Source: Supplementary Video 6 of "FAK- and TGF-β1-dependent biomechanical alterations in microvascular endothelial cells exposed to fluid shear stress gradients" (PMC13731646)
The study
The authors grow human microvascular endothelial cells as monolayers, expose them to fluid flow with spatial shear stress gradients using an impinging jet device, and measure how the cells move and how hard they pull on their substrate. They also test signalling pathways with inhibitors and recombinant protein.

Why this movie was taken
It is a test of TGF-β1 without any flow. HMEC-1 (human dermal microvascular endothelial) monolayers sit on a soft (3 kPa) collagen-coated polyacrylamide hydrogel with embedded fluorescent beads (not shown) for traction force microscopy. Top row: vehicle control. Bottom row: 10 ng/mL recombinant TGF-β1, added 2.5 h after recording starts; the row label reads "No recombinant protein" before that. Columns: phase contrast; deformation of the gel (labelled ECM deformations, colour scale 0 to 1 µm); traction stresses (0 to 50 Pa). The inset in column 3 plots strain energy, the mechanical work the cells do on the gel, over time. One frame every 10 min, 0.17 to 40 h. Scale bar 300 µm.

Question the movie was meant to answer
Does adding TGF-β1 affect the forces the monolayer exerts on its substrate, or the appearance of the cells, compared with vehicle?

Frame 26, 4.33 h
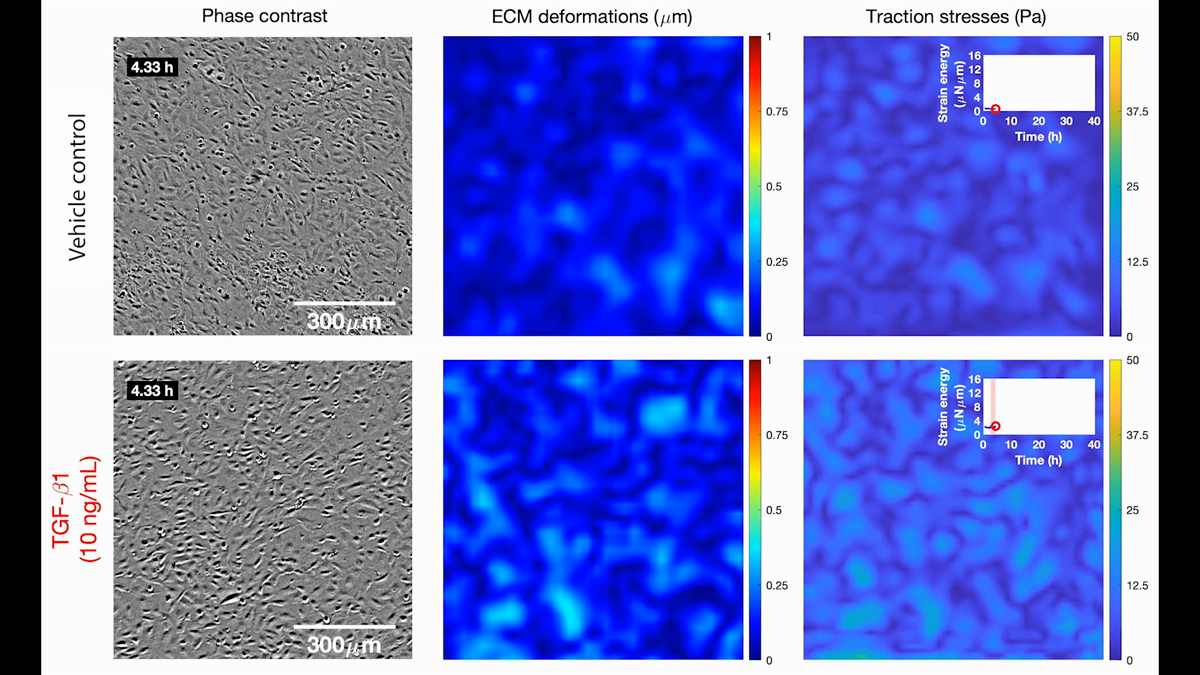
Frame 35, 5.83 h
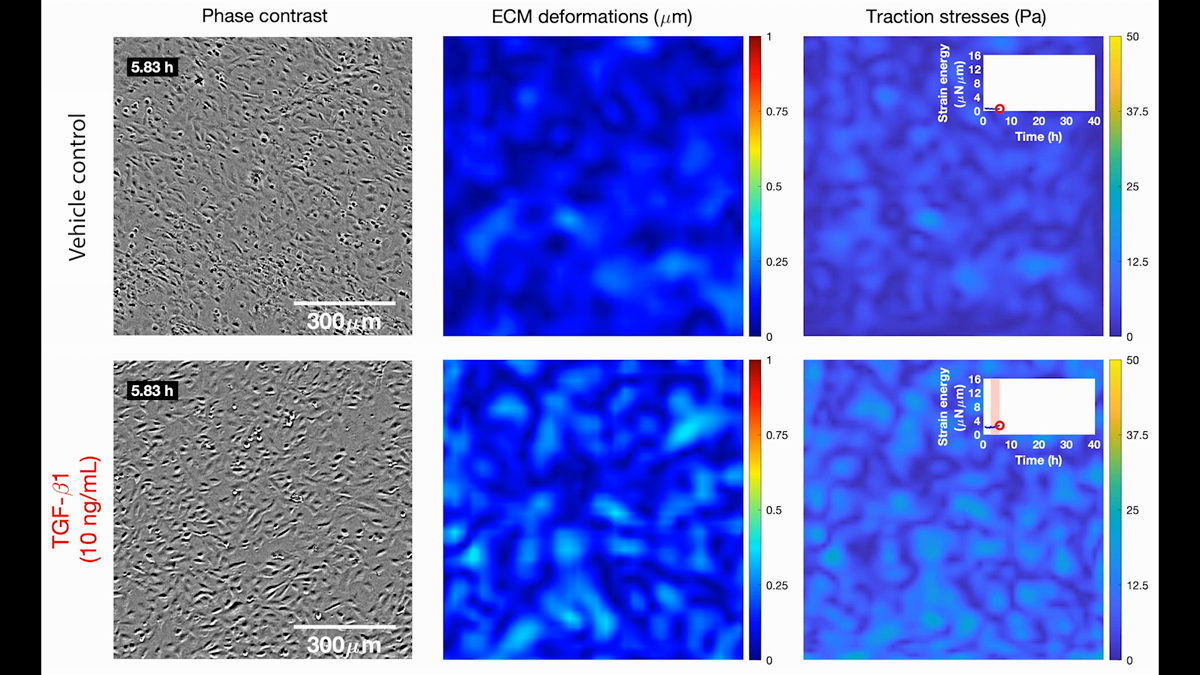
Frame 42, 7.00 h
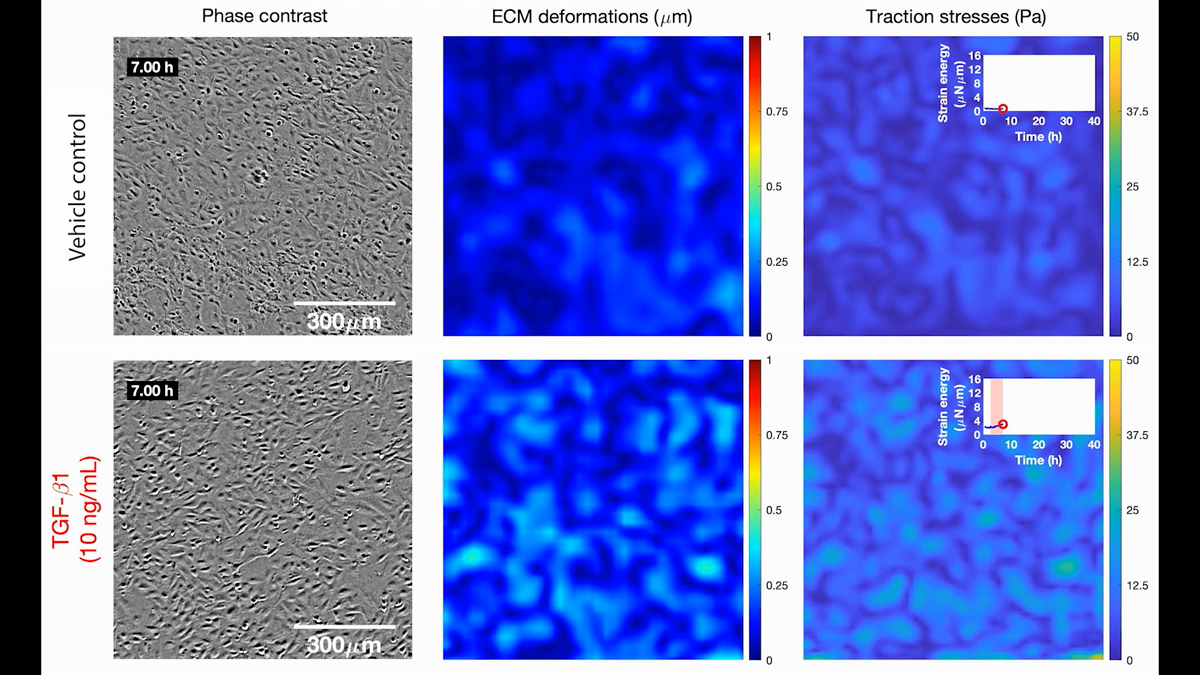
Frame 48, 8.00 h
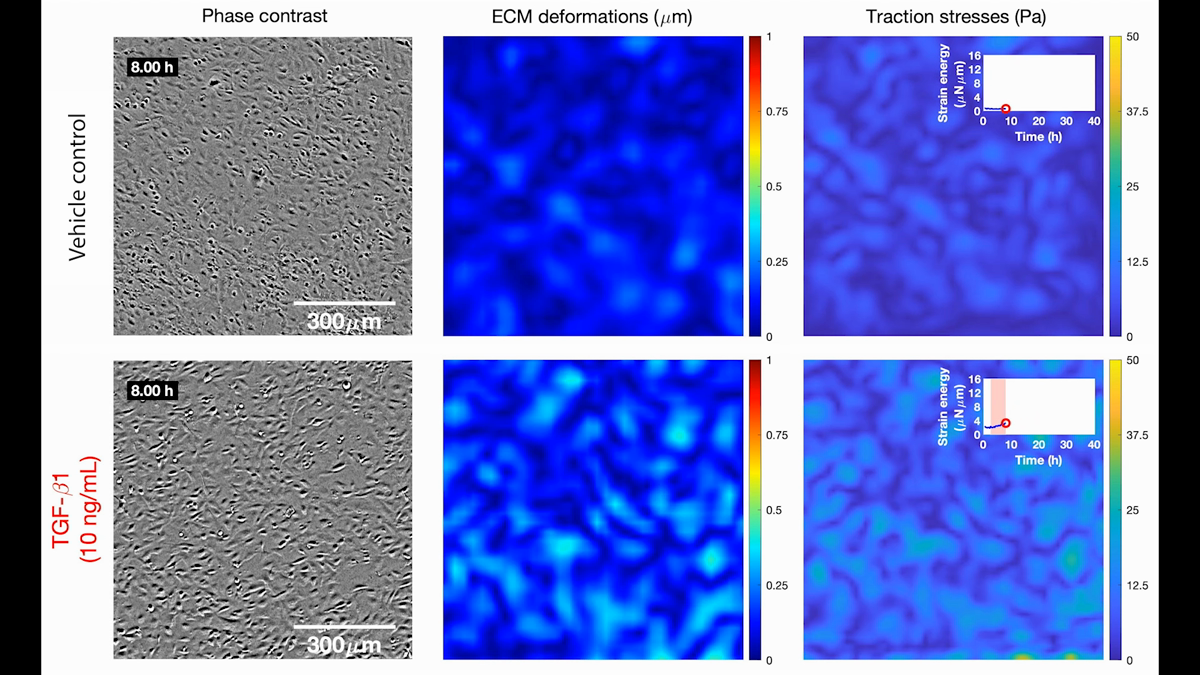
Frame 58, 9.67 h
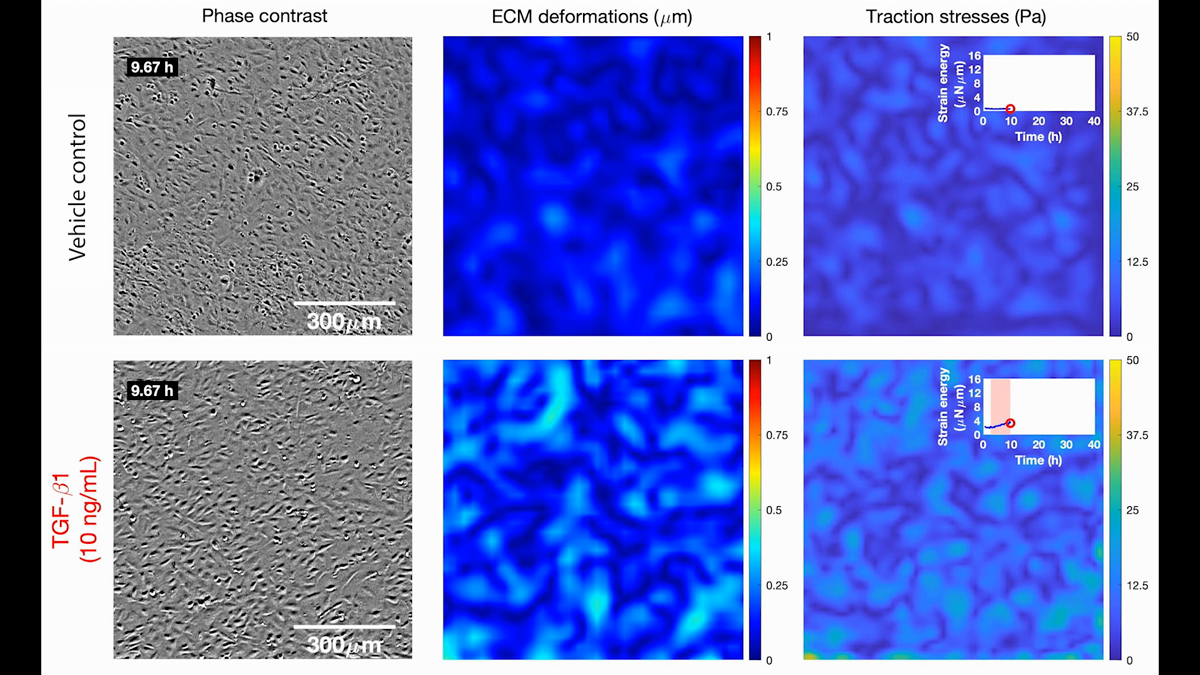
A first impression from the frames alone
Contractility rises at a nearly constant rate for 37.5 h without saturating. Treated strain energy goes from about 2.2 µN·µm at baseline to about 3.4 at 8 h, 7 at 18.5 h, 9.4 at 26.7 h and 14 to 15.5 at the end, while the control stays near 1. On an elastic gel, energy scales roughly with traction squared. The square roots of these values (about 1.5, 1.8, 2.6, 3.1, 3.7 to 3.9) climb almost linearly, so the apparent acceleration of energy may hide a steady gain in traction per hour. Receptor-Smad signalling often adapts within hours in other cells. An unabated rise therefore suggests accumulation of a long-lived product, such as contractile proteins, adhesions or deposited matrix, or self-sustained (autocrine) TGF-β signalling. The kinetics are measured; the mechanism is inference. The treated sheet also started about three times higher, and only one field per condition is shown.

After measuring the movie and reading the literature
TGF-β1 makes one endothelial sheet pull steadily harder
In the one filmed sheet given TGF-β1, small-vessel lining cells pulled on their gel harder and harder for 37.5 hours with no plateau, at a roughly steady but slightly slowing rate, and the authors already plot this rise in their paper.

The first reader saw traction rise after TGF-β1 for 37.5 h at a nearly constant rate without levelling off. This movie holds one treated and one vehicle sheet, so every measurement here is n = 1 of 1. The cause of the rise was not tested by washout, late receptor block or protein time courses in anything I read.

The rise is real in this sheet. Treated energy goes from 2.0 µN·µm before addition to 14.7 in the last hour, 7.3-fold, while the control drifts from 0.62 to 0.88, 1.4-fold. Decoded maps give 2.6-fold traction and 3.0-fold deformation, and they track the inset at r = 0.994.

The constant rate is only approximate. A line fits the square root of energy well (R2 0.979), so the upward bend of the energy curve is mostly the square law, as the reader guessed. A slowing curve fits better: 0.076 per h before 20 h, 0.056 after, and the bootstrap interval for curvature excludes zero. Deformation shows no slowing. There is no plateau; any saturation would take longer than the film.

Artefact is unlikely. The reference image was taken at the end after SDS, so accumulating error should inflate early frames. All thirds of the field rise. Deformation patterns change over hours, unlike a simulated frozen pattern, which keeps r = 0.88 at 10 h. However, late patterns last longer, and the mean pattern of the last 10 h holds 0.56 of the variance, so a persistent part grows. Static sheets in Video 4 lack a sustained climb in 2 of 2, but both rise by about 1.4-1.6-fold and fall again.

The mechanism stays open. Slow remodelling fits: HMEC-1 at this dose elongate, though TGF-β1 is reported as the weaker inducer, and in breast epithelial cells a Smad peak near 12 h is followed by lasting output. The authors propose a force-TGF-β1 feedback loop; nothing here separates it from accumulation. Receptor inhibitors remove the slow rise under flow, a different stimulus and, for LY-364947, one experiment.

The paper reports the rise: progressive, about 300% at 20 h, plotted in Fig. 7B for four experiments; this sheet is 3.7 times baseline at 22.5 h. I could not open Fig. 7, so I do not know whether the mean curve slows. Supplementary Figs 6 and 8 cover flow only. Methods place addition before recording; the legends and the 2.0 h hinge place it after. Overall: real, already in the paper, mechanism untested, low novelty.

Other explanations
1. Progressive bead-reference or gel error (about 5%). The reference is taken after SDS at the END, so accumulating error should enlarge early maps. A simulated frozen pattern plus noise keeps r = 0.88 at 1 h and 10 h; the treated deformation maps, scaled to r at 10 min, fall to 0.47 (first half) and 0.73 (second half) at 1 h and to 0.02 and 0.17 at 10 h. Against this rejection: late patterns last longer, and the mean pattern of the last 10 h carries 0.56 of the variance (0.22 in the first 10 h), so a partly persistent component grows. The control is even more persistent (0.57, then 0.80) yet has little rise. Beads are not shown.

2. Self-sustaining autocrine TGF-β loop (about 20% as a necessary part). For: authors propose force-driven activation of latent TGF-β1. Against: mild slowing, not speeding up; added ligand is probably near saturating (established knowledge). Untested.

3. Sheet differences (about 5%). Treated sheet started about 3x higher in energy and with a shorter correlation length (36 vs 63 µm). No vehicle sheet matched for starting energy is in this movie. The nearest check, a static HMEC-1 sheet at about 30-47 µN·µm in Video 4, rose and fell rather than climbing. Static sheets can therefore drift by about 1.5x, small beside 7.3x.

4. Rising density (about 5%). Dark-pixel fraction 0.064 to 0.066 is a weak proxy; not excluded.

5. Display clipping: excluded as the cause, since the unclipped deformation map and the inset agree.

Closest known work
NEAREST: PMC13731646 (source, opened): same experiment and curve, N = 4. Left as new: only the force-scale fit with mild slowing, and the pattern-lifetime measurement, each from one sheet.
PMC9177138 (opened): TGF-β1-treated corneal keratocytes on polyacrylamide; higher traction goes with larger adhesions, and time-lapse traction begins 48 h after treatment for 72 h. Different cell type; the initial rise is not covered.
PMC8879083 (opened): HMEC-1, TGF-β1 or TGF-β2 at 10 ng/mL, elongation and contraction-marker blots at 48-72 h; same cells and dose, no traction measurement in the passages read.
PMC5972147 (opened): MCF10A, transient pSMAD2/3 with lasting SNAIL1/GLI1; no force in the passages read.
PMC9232152 (opened): TNF-α raises HUVEC traction within minutes; different cytokine and far faster.
PMC12529497 (opened): fibroblasts, stiffness and TGF-β, traction imaged for 16 h; different cell type.
PMC6890669 (search listing only): HMEC-1 and HUVEC traction against stiffness.

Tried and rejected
Exponential growth of energy or of its square root fits worst (R2 0.955 and 0.951). Strict linearity of sqrt(energy) is mildly rejected; in the interior crop of the traction map the line and the curve cannot be separated.
My earlier statements that static sheets in Video 4 are near flat, and that patterns lose almost all memory within about 10 h, were too strong and are narrowed after a check.
Colour-line tracing of the inset in a check failed (background blue); the marker position replaced it. Control frame 1 gives an impossible -0.09 and was dropped from baselines.
Frame differences: phase panels change most around frames 15-17 in control, fitting liquid addition or refocus; no frozen span in the panels measured.
Phase alignment was dominated by side-shading and not used.
Energy from the shown panel is about 4x below the treated inset, which would fit the inset covering a larger field; inference only, and the control ratio is less steady.
Ten searches showed no other endothelial traction time course with TGF-β1 among the results listed.

